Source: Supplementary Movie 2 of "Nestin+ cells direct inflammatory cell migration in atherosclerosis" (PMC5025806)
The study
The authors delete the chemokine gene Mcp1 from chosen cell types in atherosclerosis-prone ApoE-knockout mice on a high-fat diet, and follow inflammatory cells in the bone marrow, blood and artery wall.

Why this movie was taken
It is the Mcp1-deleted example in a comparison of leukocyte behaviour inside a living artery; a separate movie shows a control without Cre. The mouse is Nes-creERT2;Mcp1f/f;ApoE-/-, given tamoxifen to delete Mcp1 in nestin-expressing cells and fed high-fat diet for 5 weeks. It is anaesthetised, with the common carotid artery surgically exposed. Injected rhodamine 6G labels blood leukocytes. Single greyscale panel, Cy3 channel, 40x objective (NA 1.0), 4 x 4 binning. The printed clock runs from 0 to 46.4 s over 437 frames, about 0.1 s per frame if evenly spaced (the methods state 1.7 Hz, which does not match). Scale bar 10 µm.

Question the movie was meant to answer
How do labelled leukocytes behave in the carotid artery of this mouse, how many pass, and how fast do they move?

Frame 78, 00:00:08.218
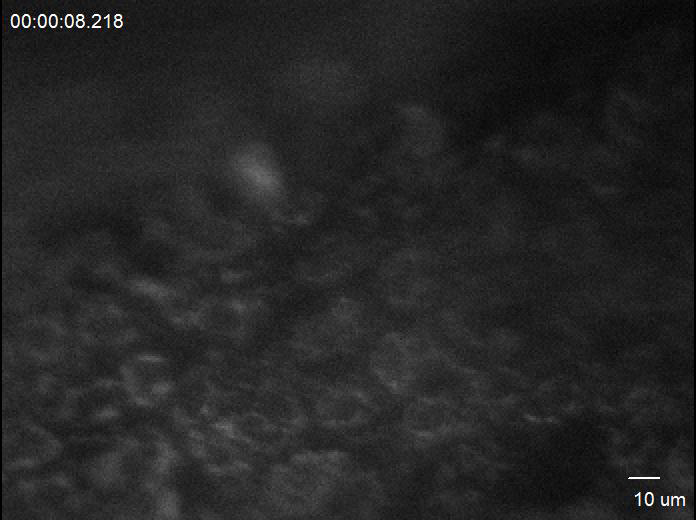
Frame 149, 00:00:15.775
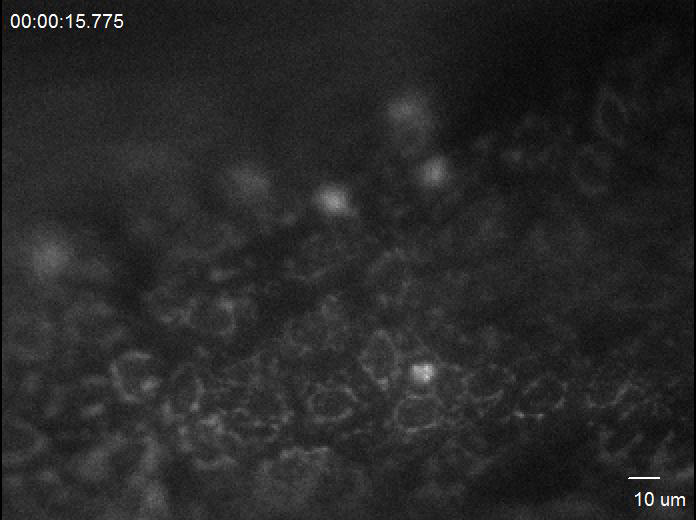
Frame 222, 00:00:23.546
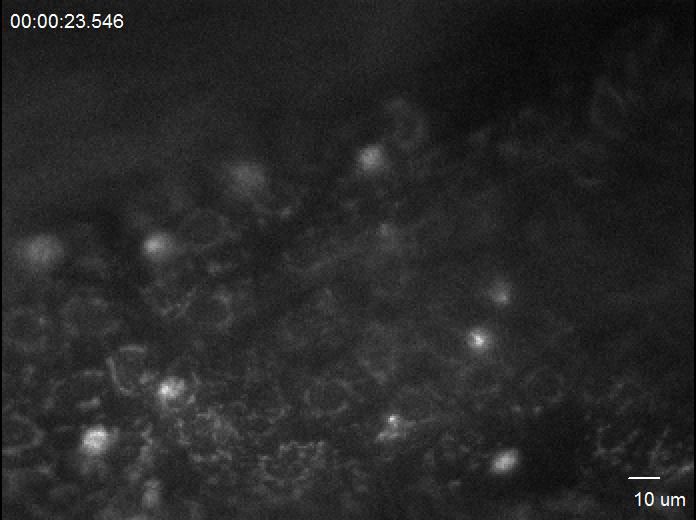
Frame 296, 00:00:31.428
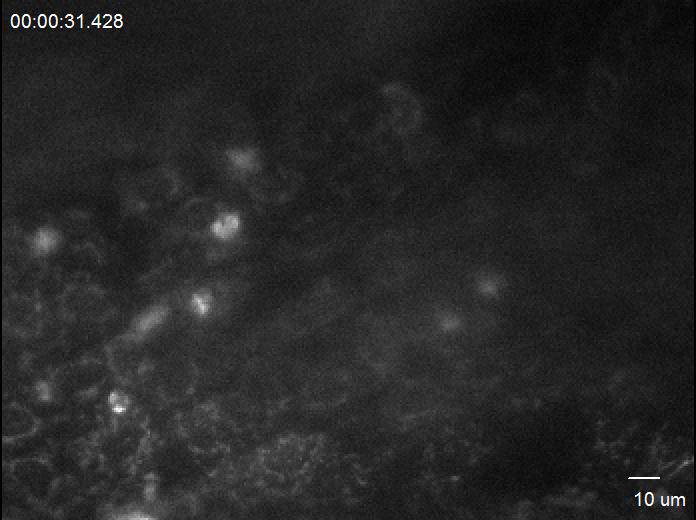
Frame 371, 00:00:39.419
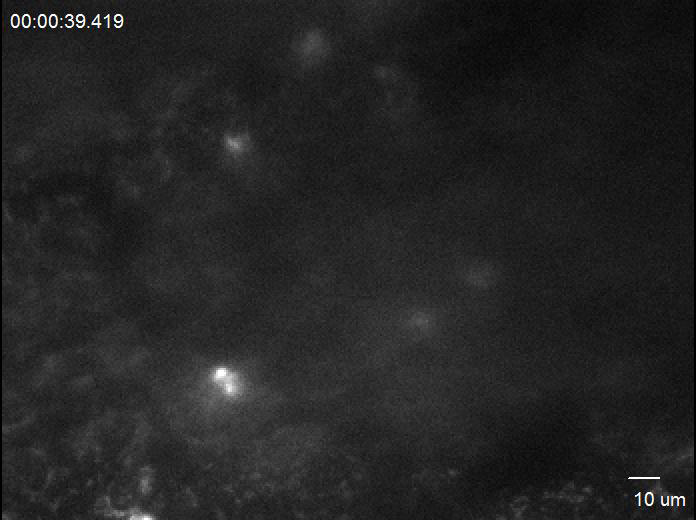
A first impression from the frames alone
An arrested leukocyte lets go within about one exposure after roughly 8 s, soon after another leukocyte contacted it. Seen: the kymograph holds one nearly level track from about frame 205 to 282-285. A second track branches from it and leaves near frames 265-275. The long track then stops abruptly instead of sloping away. Inference: an immature integrin-held contact failed, either spontaneously under pulsatile load or because the collision loosened it. Known: arrest can reverse before adhesion strengthens. An abrupt end after seconds of near-rest means the contact was lost all at once, without a return to slow rolling. The frames do not show the cause.

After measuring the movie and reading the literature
Stalled white blood cell creeps, then lets go
In a living mouse carotid artery, one white blood cell that had slowed almost to a stop began creeping again while another cell rolled around it and was gone from the wall two seconds later, but counts over other cells do not show that such contacts cause release.

The tests that a collision cause needs did not support it. Cells were faster after contact onset in 2 of 8 events, against 20 of 48 no-contact controls, and slow cells were lost in 2 of 17 touching and 4 of 60 alone cell-cycles. Both have little power. What remains is one well-measured cell.

The first reader saw a leukocyte rest for about 8 s and then let go at once, soon after another touched it. I registered the sharpest frame of each wall swing to the wall-cell rims and followed this cell, A. It rolled in, slowing from about 5 to 0.15 um/s, and was nearly still for only about 2 s (frames 241-261). The second cell, C, did not branch from A. It arrived from the right, reached A at about frames 257-261, swung round it at one cell diameter, and left at 277-278. A's steps rose from 0.1-0.2 um per cycle to 1.6 um by frame 285, so A did slope away, by about 4.5 um. Then it was gone within one frame interval: the site held about 400 intensity units at 286, against about 16,000 in the same defocused phase before. A dim object, D, was about one cell diameter away in that last cycle.

The timing makes a push by C plausible. Against it, A kept accelerating after C left, an earlier contact with B left A slowing, and the coarse automated test did not score A itself as faster at frame 257. A later cell slowed at nearly the same place and jumped about 13 um with no bright neighbour in view. In the control movie, close groups of cells persist in sampled frames. Pulsatile load is possible, but the phase of loss is confounded with defocus and the swing's source is unknown.

The paper reports only rolling counts and velocities, in the text and Supplementary Fig. 6; Figs 2 and 3 hold no such data. The nearest paper opened, PMC4928115, shows forward jumps when a neutrophil tether breaks in vitro. What is left as new is a single arterial example of creep beginning during neighbour contact.

Seen: slowing, near-rest, contact, creep, loss. Untested: cause, bonds and integrins. My verdict is a new case of known reversible adhesion, with spontaneous release at least as likely as a collision effect. Deciding needs many contacts, a faster camera and adhesion blockade.

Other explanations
(1) Spontaneous end of slow rolling, contacts coincidental; about 0.5. For: failed pooled tests, the later lone cell at the same place. Against: timing of A's speed change with C.
(2) C loosened A; about 0.35, evidence above.
(3) D, passing in the last cycle, contributed to the final loss; about 0.2, can co-exist with 1 or 2. For: about one cell diameter away at 284-285. Against: dim, depth unknown, A already accelerating.
(4) Pulsatile load triggered the loss; can co-exist. A and C both go at the sharp-to-defocused transition; 28 of 36 track ends fall 0-1 frames after the sharp frame, but detection is poorest then, so this is confounded. Heartbeat, breathing and alias cannot be told apart.
(5) Focus, bleaching or drift artefact: rejected for A.
(6) A and C swapped identity: <0.05; pair axis rotates smoothly.

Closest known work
Nearest opened: PMC4928115 (passages). Neutrophils on P-selectin jump forward when a tether breaks. Same: sudden release of a load-bearing attachment. Differs: in vitro, cell keeps rolling, no neighbour.
PMC8230032 (passages): tether review, jumps of about 2 um. No tether is resolved here.
PMC3818079 (passages): about half of adherent neutrophils detach from mouse venules after a chemerin peptide. Same: adhesion reversible in vivo. Differs: drug, venules, minutes.
PMC6382425 (opened): review of intravital imaging in atherosclerosis; no collision-linked release.
PMC3281875 (search result only): adherent cells change local shear and cell-cell interactions in a flow chamber.
Left as new: one in vivo arterial example of creep beginning during neighbour contact. Ten title/abstract searches found no such report; older non-open papers were not reachable.

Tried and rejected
Rejected: loss by defocus; identity swap; registration error. Came out against a collision cause: speed change at contact onset, 2/8 against 20/48; slow-cell loss, p=0.61. All cells, loss when touching was 18/48 against 44/173, p=0.11, not significant and mixed with label swaps. Control movie: touching losses 21/237 against 11/514, nominally significant, and slow cells faster after contact 21/35 against 164/263, no difference; both rest on poor registration and label swaps in clusters, so neither is used. Phase-locking: confounded. Track ends in the lane are an imperfect count of exits: the track ending at 421 is a jump, not a loss.

